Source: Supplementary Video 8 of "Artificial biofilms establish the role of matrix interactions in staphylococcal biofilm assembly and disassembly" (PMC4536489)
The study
The authors ask how physical interactions between bacterial cells and the surrounding extracellular polymers relate to the structure and mechanics of biofilms. They compare natural biofilms with mixtures of planktonic cells and chitosan, vary the pH, and track individual cells by confocal microscopy.

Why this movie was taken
It is the untreated control for a test of pH change in a second species, Staphylococcus aureus strain SH1000. The biofilm was grown for 18 hours at 37 °C, shaken at 60 RPM, in a chambered coverglass in tryptic soy broth with 1% glucose; its pH is 4.6 and was not adjusted. Green is Syto9, a nucleic acid stain marking the bacteria; the polymer matrix is not labelled. Single panel, one confocal plane, 100x oil objective, field about 31 x 31 µm. The methods state time series of 150 images at 15 frames per second (about 10 s); no clock is printed, and the file contains repeated frames. Scale bar 5 µm.

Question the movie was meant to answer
How much, if at all, do individual cells move within an untreated S. aureus biofilm over a few seconds?

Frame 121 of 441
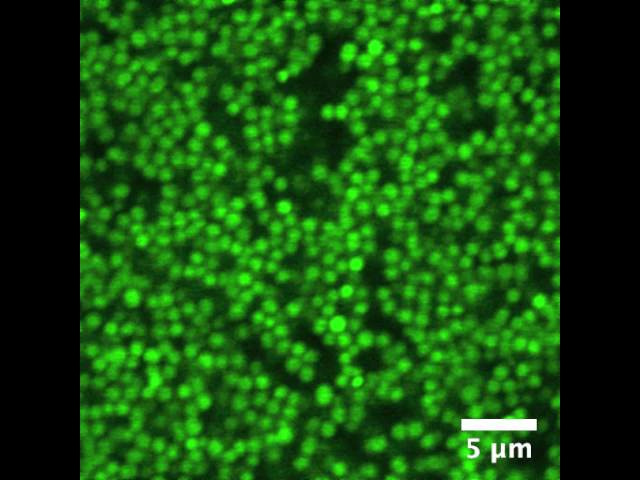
This is a *Staphylococcus aureus* biofilm, a community of non-motile cocci held in polymers they secrete or release. In staphylococci generally, that matrix contains partly deacetylated, positively charged polysaccharide (PNAG/PIA), extracellular DNA and proteins, in proportions that vary with strain and conditions. With no flagella, a cell can shift only by thermal jostling, flow, or pushing by growing neighbours, and growth is far too slow to matter over ten seconds. Cell displacement therefore reports how firmly matrix and neighbours hold each coccus. Fermentation of the added glucose probably brought the culture to pH 4.6, where protonated amines on the polysaccharide could bind the anionic cell surface; other work also implicates proteins and DNA in acid-dependent cohesion. This control asks how much cells move when that acidity is left alone.

At the start the biofilm is mature and crowded: Syto9-stained cocci about 1 µm across pack into irregular, touching clusters, including pairs that may be recent divisions. Cell-poor gaps a few micrometres wide separate some clusters and may hold fluid or unlabelled matrix. Cells vary in Syto9 signal, through differences in nucleic acid content, dye uptake or depth in the focal plane. The irregular, gapped packing fits an attractive, gel-like network, but one frame cannot show whether the cells are immobilised.

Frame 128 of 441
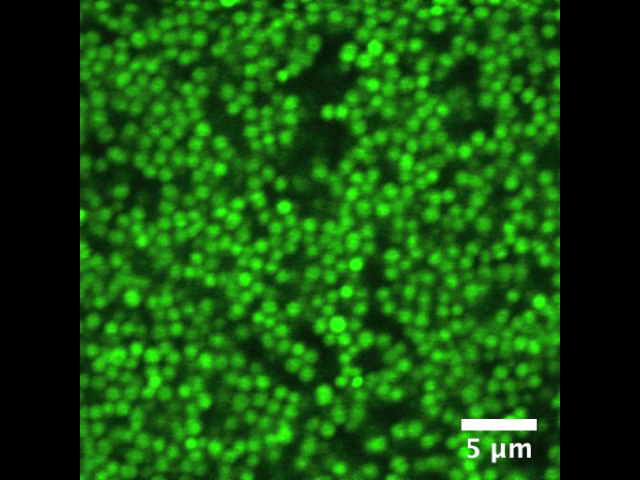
The cocci stay in place over this interval: neighbours keep the same contacts, clusters keep their outlines, and no cell crosses or enters a gap. Small changes in cell edges and Syto9 signal are no larger than frame-to-frame flicker, so I read them as noise or slight wobble within a fixed site.

The interval is probably only about 0.2 s, given the repeated frames, but that still says something. A free 1 µm sphere in water would diffuse roughly half a micrometre in that time, about half a cell width, and these cells move far less. In the dense regions crowding alone could cage them. Cocci bordering the gaps, such as the pair projecting into the large upper gap, seem to have open space beside them yet also stay put. That favours adhesion to neighbours or matrix, although unlabelled polymer filling the gaps, or contacts above and below this plane, could also hold them. Slower drift or rearrangement needs a longer interval to test.

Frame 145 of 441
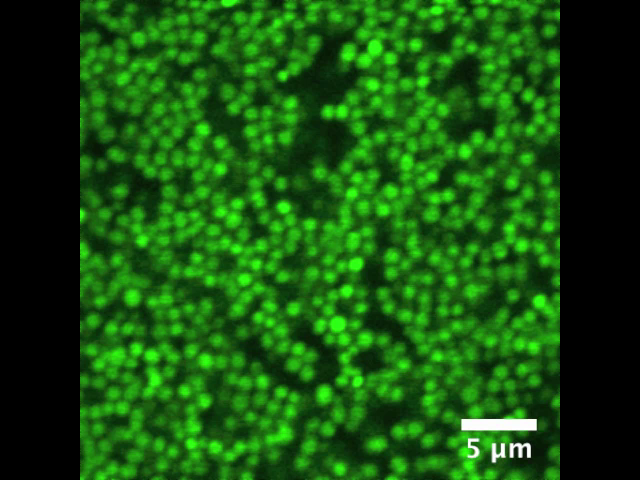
The biofilm still behaves as a solid on this timescale: the cocci keep their places and neighbours, and any displacement is too small to separate from flicker. The new information is the longer wait. Since the first note about 0.7 s has passed, long enough for a free 1 µm sphere in water to wander about a cell diameter, yet position changes have not visibly accumulated. That fits confinement around fixed sites better than slow diffusion, though very slow drift remains possible.

The strongest cases are cocci with few neighbours in this plane. The small cluster flanked by gaps in the lower half of the field, and the thin chain of cells beside it, neither bend nor break. The cocci also show no consistent fading or brightening, so they are probably held in depth as well. Cohesion by adhesive polymer at this acidic pH could explain this, but the unlabelled matrix and this unadjusted control cannot show which bond does the holding.

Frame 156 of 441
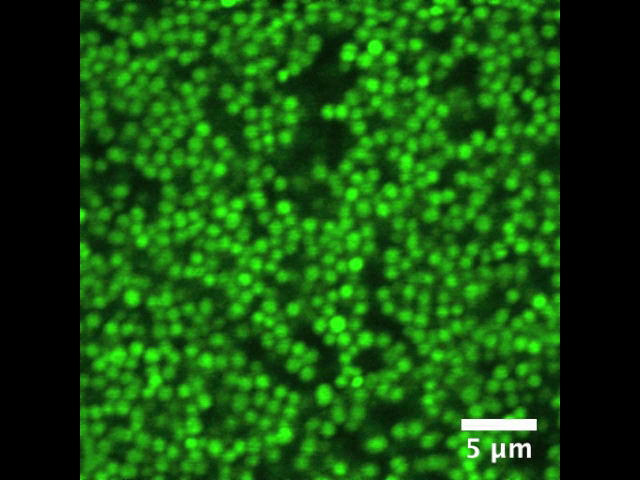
The biofilm shows no visible rearrangement over this further third of a second: the cocci keep their places and neighbours, and the small changes in shape and Syto9 signal come and go like flicker. Nor do the clusters shift together or shear past one another, so there is no sign of flow or of the network relaxing. The typical coccus ends within about 0.02 µm of where it started, a few hundredths of a cell diameter at most and no more than the measurement noise, so any thermal wobble is smaller still.

The large upper gap qualifies my earlier reading of its border cells. Its lower part holds faint, blurred Syto9 signals that persist in the same places, probably cocci just above or below the focal plane. Part of this gap may therefore be a dip in a three-dimensional network rather than open fluid, and contacts in depth could help hold the border cells. Adhesion remains likely, but their stillness is weaker evidence for it than I suggested.

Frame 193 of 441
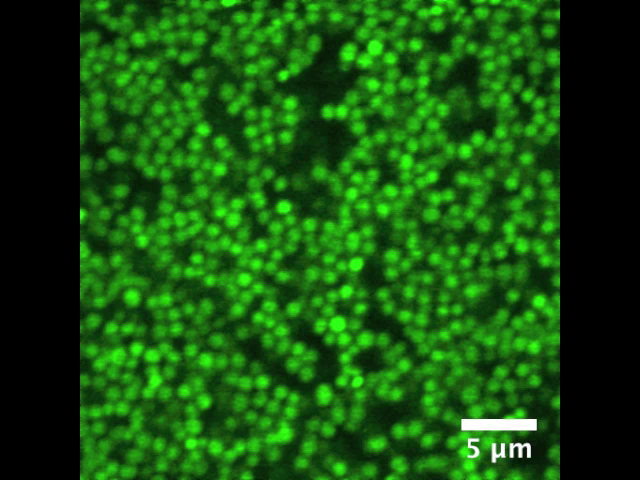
The cocci again show no visible rearrangement. This wait was longer, about 1.1 s, which brings the total since the first note to about 2.2 s. A free coccus-sized sphere in water would typically wander about two cell diameters in that time. Here the pair projecting into the large upper gap, the small cluster between the lower gaps and the cells in dense patches all keep their sites and neighbours. Some dense-patch cells look smeared at the end, but their centres have not shifted, so I do not count this as movement. Displacement is not growing with waiting time, which strengthens the case for elastic caging over slow diffusion.

The stillness says nothing about whether the cells are alive: *S. aureus* has no swimming machinery, and Syto9 also stains dead bacteria. It reports passive mechanics, so thermal energy is probably too weak to break the bonds or crowding that hold these cells within seconds.

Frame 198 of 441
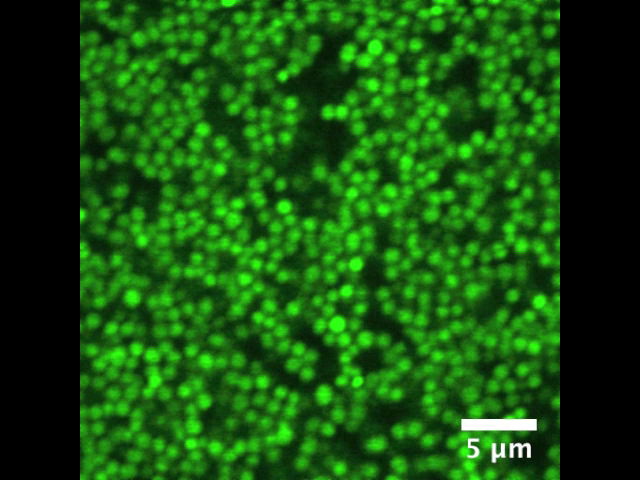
The biofilm did not visibly rearrange: its cocci keep the same sites and neighbours over about 0.2 s. A free coccus-sized sphere in water would typically move about half a micrometre in that time, but the small cluster between the lower gaps keeps its shape, and the pair projecting into the large upper gap stays put.

Several of the dense-patch cells that looked smeared in the last note are again distinct, rounded cocci at their old sites. The smear coincides with a periodic refresh of the video compression, which redraws a single scan differently, so it is no evidence that these cells wobble out of plane. Cell centres in and around the patches keep their sites to within about a tenth of a cell diameter from one scan to the next. The cells remain confined, although so short an interval adds little to the case against slow drift.

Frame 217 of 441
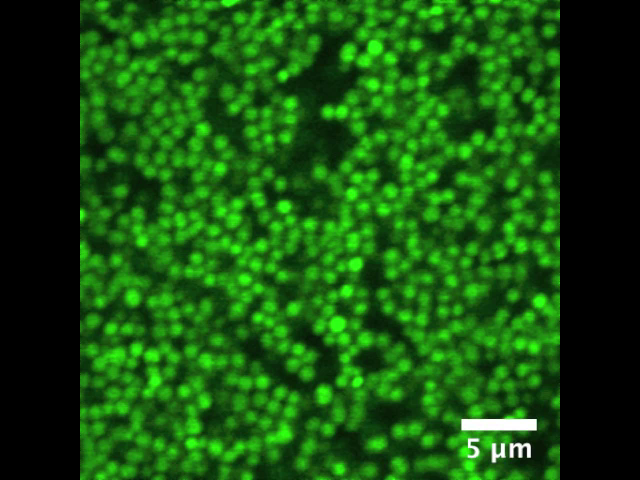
The biofilm did not visibly rearrange: over about 0.6 s the cocci kept their sites and contacts, and no gap opened, closed or admitted a cell. About 3.0 s have now passed since the first note, enough for a free coccus-sized sphere in water to wander more than two cell diameters. Even the narrow chain between the lower gaps remains intact, as does the small cluster beside it. Some dense-patch cocci blur again at the end, but compression is refreshed at this frame and their centres do not shift, so this is not movement.

The cells therefore continue to behave as if elastically caged, with bonds or crowding outlasting the observation. That does not make the biofilm a permanent solid: in mechanical tests of other bacterial biofilms, stress commonly relaxes over roughly 18 minutes [PMC8352988], probably as matrix contacts break and re-form. This control is too short to test such slow flow.

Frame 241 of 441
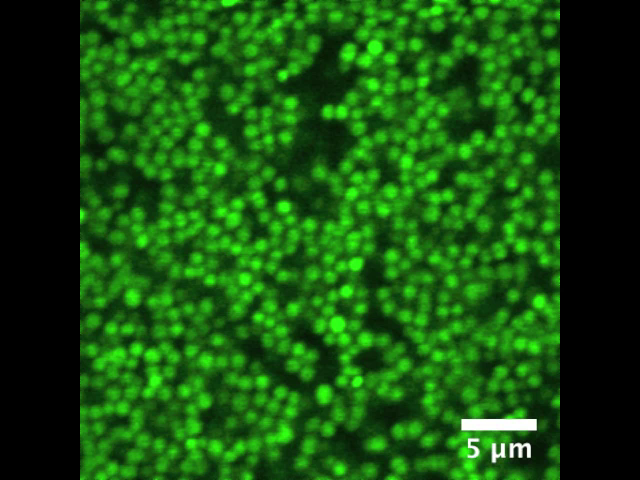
The biofilm again shows no visible rearrangement: over about 0.7 s the cocci keep their sites and neighbours, and the small cluster and chain between the lower gaps stay intact. About 3.7 s have now passed since the first note, still without visible drift.

Orientation adds a separate test, because a cell tethered at one flexible point could stay in place yet swivel. The pair projecting into the large upper gap keeps the same axis to within one or two degrees, and the small, strongly stained oval cell at the lower end of the chain keeps its tilt to within several degrees. A free pair of cocci in water would typically turn by tens of degrees over the time since the first note. These cells are therefore probably held by several contacts or by a stiff, broad one, perhaps matrix polymer, wall linkage between recently divided sisters, or neighbours out of plane. Most single cocci look too round for their rotation to be judged.

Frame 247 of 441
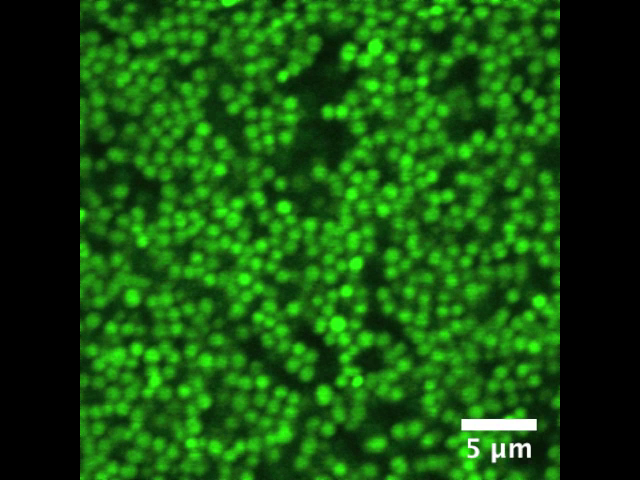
The biofilm did not visibly rearrange: over about 0.2 s its cocci kept their sites and contacts, and the pair projecting into the large upper gap kept its spacing and axis. Cells beside that gap vary slightly in outline from scan to scan, but their centres do not shift, so I treat this as image noise. Total observation is now about 3.9 s, and this short step adds little to the case against slow drift.

The faint, blurred signals in the lower part of the gap also stay put, neither sharpening into focus nor fading away. If they are cocci just outside this plane, as seems likely, they too are held rather than drifting through fluid. That fits a connected three-dimensional network, although their blur would hide small movements and the polymer that might hold them is unlabelled.

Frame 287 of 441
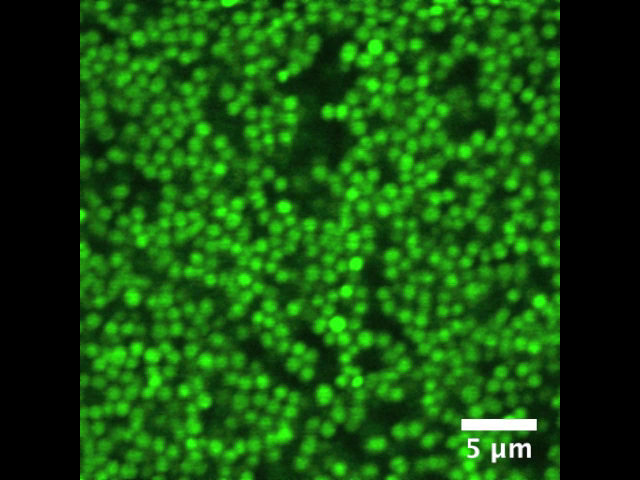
The biofilm again did not visibly rearrange over about 1.3 s, the longest wait so far. The cocci kept their sites and contacts, including the pair projecting into the large upper gap, the small cluster between the lower gaps and the strongly stained large coccus beside it.

About 5.2 s have now passed since the first note, allowing a firmer limit. The typical coccus has shifted by no more than about 0.02 µm, whereas a free sphere of its size in water would wander about 3 µm. If the cells were slowly diffusing, they would have to do so at least ten thousand times more slowly than free spheres. An extremely viscous matrix could produce that slowing, but elastic caging by adhesive polymer and packed neighbours is simpler. Apparent shifts are no larger over seconds than over a fifth of a second, which fits caging, but they are mostly measurement noise, so the true wobble and its plateau remain hidden.

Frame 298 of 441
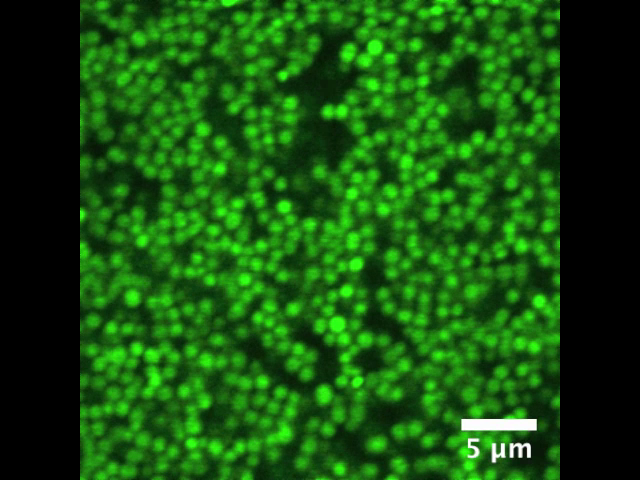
The biofilm did not visibly rearrange over about a third of a second, bringing total observation to roughly 5.5 s. Its cocci keep their sites and contacts.

The three strongly stained cocci running down beside the central gaps also keep their spacing, 1.9 and 2.3 µm from one to the next, steady to within about 0.02 µm. Spacing between cells is a useful check because stage drift cannot alter it, whereas independent diffusion would. Their stillness therefore reflects how the biofilm holds them relative to each other, probably through adhesive matrix and packed neighbours, and not merely a steady microscope. Their stronger Syto9 signal could mean more nucleic acid, better focus or a more permeable envelope, as in dying cells. Whatever the cause, they are as confined as weaker-stained neighbours, which fits a passive mechanical hold on every cell.

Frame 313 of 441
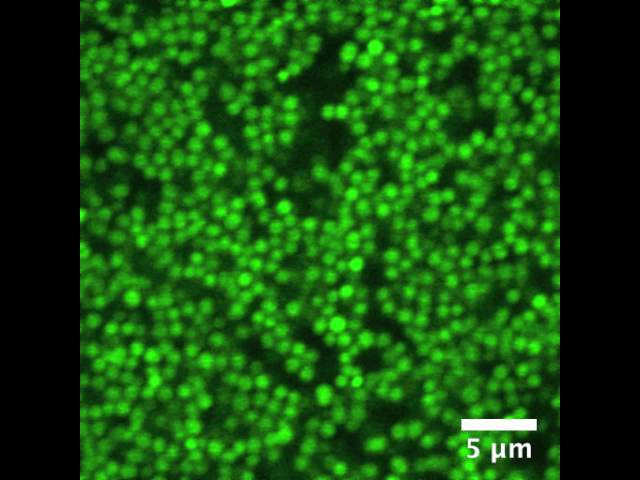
The biofilm did not visibly rearrange over about 0.5 s, bringing total observation to roughly 6.0 s. Its cocci keep their sites and contacts, including the three strongly stained cells beside the central gaps. The small oval cell at the lower end of the chain keeps its tilt to within several degrees and the pair projecting into the large upper gap keeps its axis, so neither swivels noticeably about its attachment.

Such stillness need not mean a very stiff matrix. The cells' apparent wobble, about 0.02 µm along each axis, is mostly measurement noise and so is an upper bound. A rough elastic estimate then requires surroundings of only about one pascal or more. Published moduli for bacterial biofilms run from about 10 to 1000 Pa [PMC8352988], which would reduce the wobble to a few nanometres, beyond what this movie can resolve. Fairly weak polymer bridges or crowded neighbours could therefore suffice, though the hold may be far firmer.

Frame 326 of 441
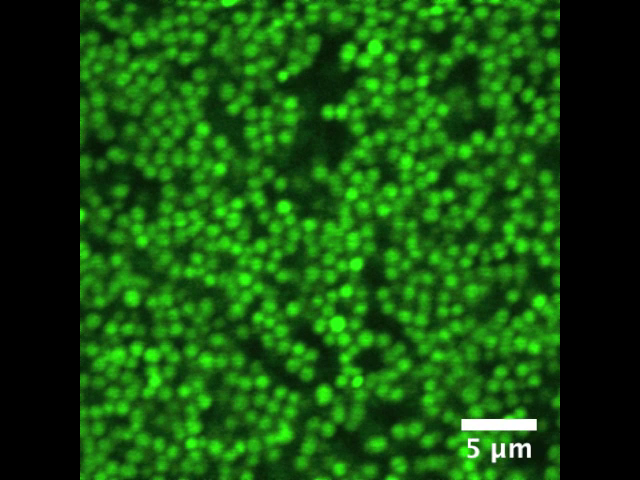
The biofilm did not visibly rearrange over about 0.4 s, bringing total observation to roughly 6.4 s. Its cocci keep their sites and contacts: the small cluster between the lower gaps holds its outline, and the three strongly stained cells beside the central gaps keep their spacing.

A few weakly stained, elongated signals just below the chain, beside the lower gap, also keep the same shape, so they are probably overlapping cocci slightly out of focus rather than cells sliding into one another. Cells with an open side might be expected to wobble more than fully surrounded ones, yet cocci in the sparsest and the densest parts of the field vary equally little in position, about 0.02 µm along each axis. If crowding alone held the cells, those beside gaps should be looser. This therefore favours adhesion, although measurement noise could hide a difference smaller than this and contacts out of plane could also hold the open-sided cells.

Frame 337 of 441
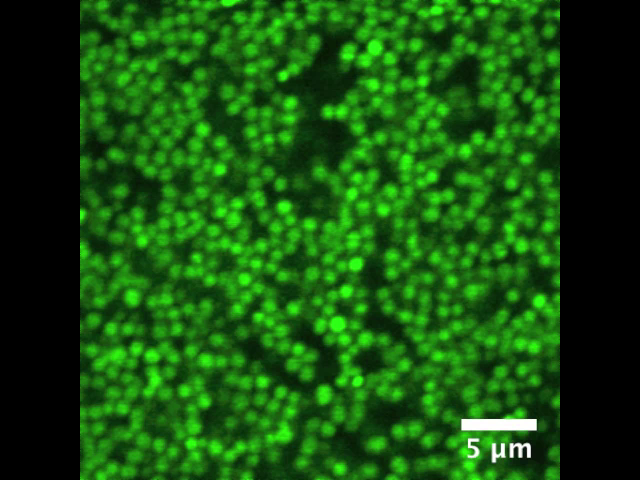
The biofilm did not visibly rearrange over about a third of a second, bringing total observation to roughly 6.7 s. Its cocci keep their sites and neighbours: the three strongly stained cells beside the central gaps hold their spacing, and the chain and small cluster below them stay intact. Crowded cells above these three look less distinct in some frames, but their centres do not move.

I earlier suggested that bonds or contacts outlast the observation, but stillness shows only that the cells' arrangement does. In other work, positively charged polysaccharide holds *S. aureus* cells together through many electrostatic links to their anionic teichoic acids, and proteins and DNA can form a similar net [PMC6593408]. If a coccus is held by many weak links of this kind, single links could break and re-form within seconds while the rest keep it in place. Such multivalent holding would also fit the slow stress relaxation known from other biofilms, but neither the links nor the matrix is visible here.

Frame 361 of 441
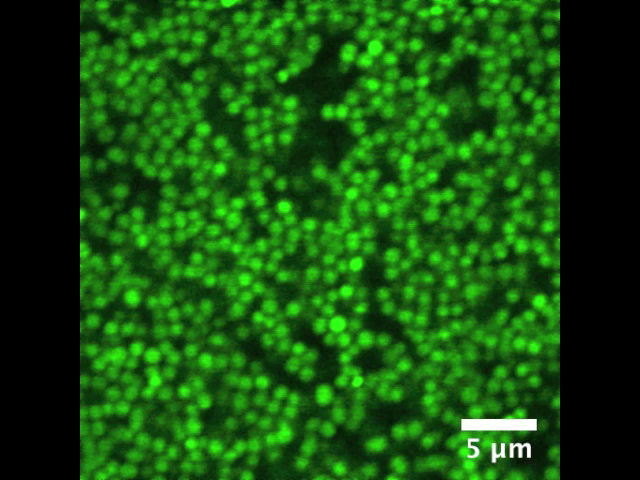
The biofilm did not visibly rearrange over about 0.7 s, bringing total observation to roughly 7.5 s. Its cocci keep their sites and contacts: the band of cells bordering the large upper gap keeps its outline, the projecting pair holds its axis, and the faint out-of-focus signals inside the gap stay put.

Pooling the cells extends what so short a movie can say. About 500 cocci are resolved well enough to follow, and none has hopped to a new site. If they behave alike and independently, a typical cell probably stays put for at least about 20 minutes before making a cell-sized hop. That qualifies my remark that this control is too short to test slow rearrangement: it argues against frequent single-cell escapes, though not against slow collective flow. Such rare escape fits cells held by several weak polymer links or hemmed in by neighbours, since either would require several constraints to give way together.

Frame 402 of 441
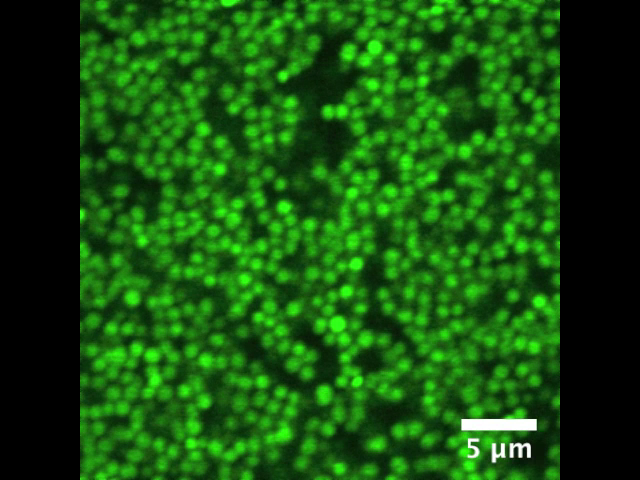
The biofilm did not visibly rearrange over about 1.3 s, bringing total observation to roughly 8.8 s. Its cocci keep their sites and contacts: the ring of cells around the lower part of the large upper gap keeps its outline, and the projecting pair stays put.

The gaps are informative too. A loose coccus should show as a stained cell changing position or flickering through focus, yet none appears in any gap. Either few cells are detached in this plane, because adhesion has captured them or shaking carried them off, or unlabelled polymer fills the gaps and excludes cells. A matrix stain would help separate these.

My estimate of the time between hops rests on cells that are resolved individually. Two of these could hardly exchange places unnoticed, because scans come about 0.07 s apart and even a free cell would need longer to cross a cell diameter. Cells that overlap in depth, or lie out of focus, are less well covered.

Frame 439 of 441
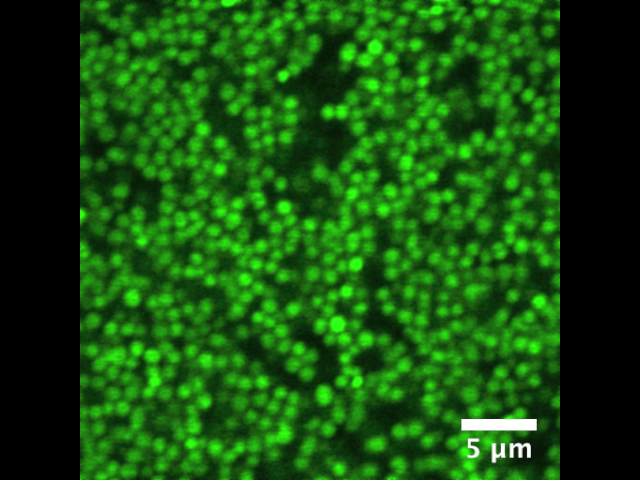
The biofilm ends the movie as it began, a solid-like assembly on this timescale. Over about 1.1 s its cocci kept their sites and contacts: the projecting pair and the cells around the lower part of the large upper gap hold their arrangement, and the faint signals inside the gap persist. About 10 s have passed since the first note, enough for a free coccus-sized sphere in water to wander four or five cell diameters. The typical coccus instead ends within about 0.01 to 0.02 µm of its starting site, and none of about 500 followed has shifted by as much as 0.1 µm. Any slow diffusion would have to be tens of thousands of times slower than in water, tightening my earlier limit.

So the control's answer is that individual cells show no movement beyond possible wobble within fixed sites. It cannot say whether acidity causes this. If protonated amines provide the main bonds, raising the pH should weaken them and might free cells, especially beside gaps; if crowding, proteins or DNA whose binding does not depend on acidity suffice, the cells should stay caged.

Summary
The *S. aureus* biofilm behaves as a crowded, solid-like network of cocci without swimming machinery. Thermal energy should jostle each cell, so its stillness reports how well matrix and neighbours confine it. When first examined (frame 121, taken as 0 s), Syto9-stained cocci about 1 µm across form irregular clusters separated by cell-poor gaps. At about 2.2 s (frame 193), 3.9 s (247), 6.4 s (326) and 9.9 s (439), they occupy the same sites beside the same neighbours. The pair projecting into the large upper gap and the cluster between the lower gaps persist, and the pair keeps its axis to within one or two degrees. Occasional blurring of dense patches is largely a video-compression effect, without displacement of the cells.

A free coccus-sized sphere in water would wander four or five cell diameters in 10 s. Elastic caging best fits the stillness, although extremely slow diffusion remains possible. In staphylococci, polysaccharide, DNA and proteins can bind cells, partly through charge [PMC6593408], and crowding can cage them. This movie cannot separate these contributions.

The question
Individual cells show no measurable net movement over about 10 s: no hopping, neighbour exchange, drift or shared flow. Of about 500 cocci followed, the typical one ends within 0.02 µm of its starting site and none shifts by as much as 0.1 µm. Frames 121 and 439 show this most directly, and 193, 247 and 326 show the same arrangement in between. Cells beside gaps and the three strongly stained cocci near the centre are the clearest cases.

The movie therefore answers "how much" down to a few hundredths of a micrometre. The remaining variation, about 0.02 µm along each axis, is mostly measurement noise, so true wobble is smaller. Movement in depth and among overlapping cells could be missed. In the companion movie of an *S. aureus* biofilm at pH 6.9, the same measurement finds some cells moving a cell diameter or more while most stay in place, so the stillness here is not a failure to detect motion. As an untreated control, this movie alone cannot show whether pH 4.6 causes the confinement.

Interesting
A few cocci stain much more strongly with Syto9 than their neighbours throughout, some also looking larger, partly because their signal saturates. They could contain more nucleic acid, have damaged envelopes or simply lie in better focus. The difference is clear, its cause unknown; propidium iodide, a DNA-content stain and z-stacks would separate these.

The gaps keep their outlines and admit no visible loose cells. They could be fluid channels whose walls capture cells, or unlabelled polymer that excludes them. I am fairly sure of the persistence in this plane, but not of the contents. Matrix stains and tracer beads of several sizes would test this.

Cocci in the sparsest parts of this plane are as still as those in the densest, to within the 0.02 µm noise, whereas in the pH 6.9 companion movie cells in sparse regions vary more in position than crowded ones. This suggests adhesion as well as crowding, with moderate confidence because contacts above or below may hold the open-sided cells. Three-dimensional tracking could compare wobble with neighbour number, and enzymes against polysaccharide, DNA or protein could show which bonds matter.

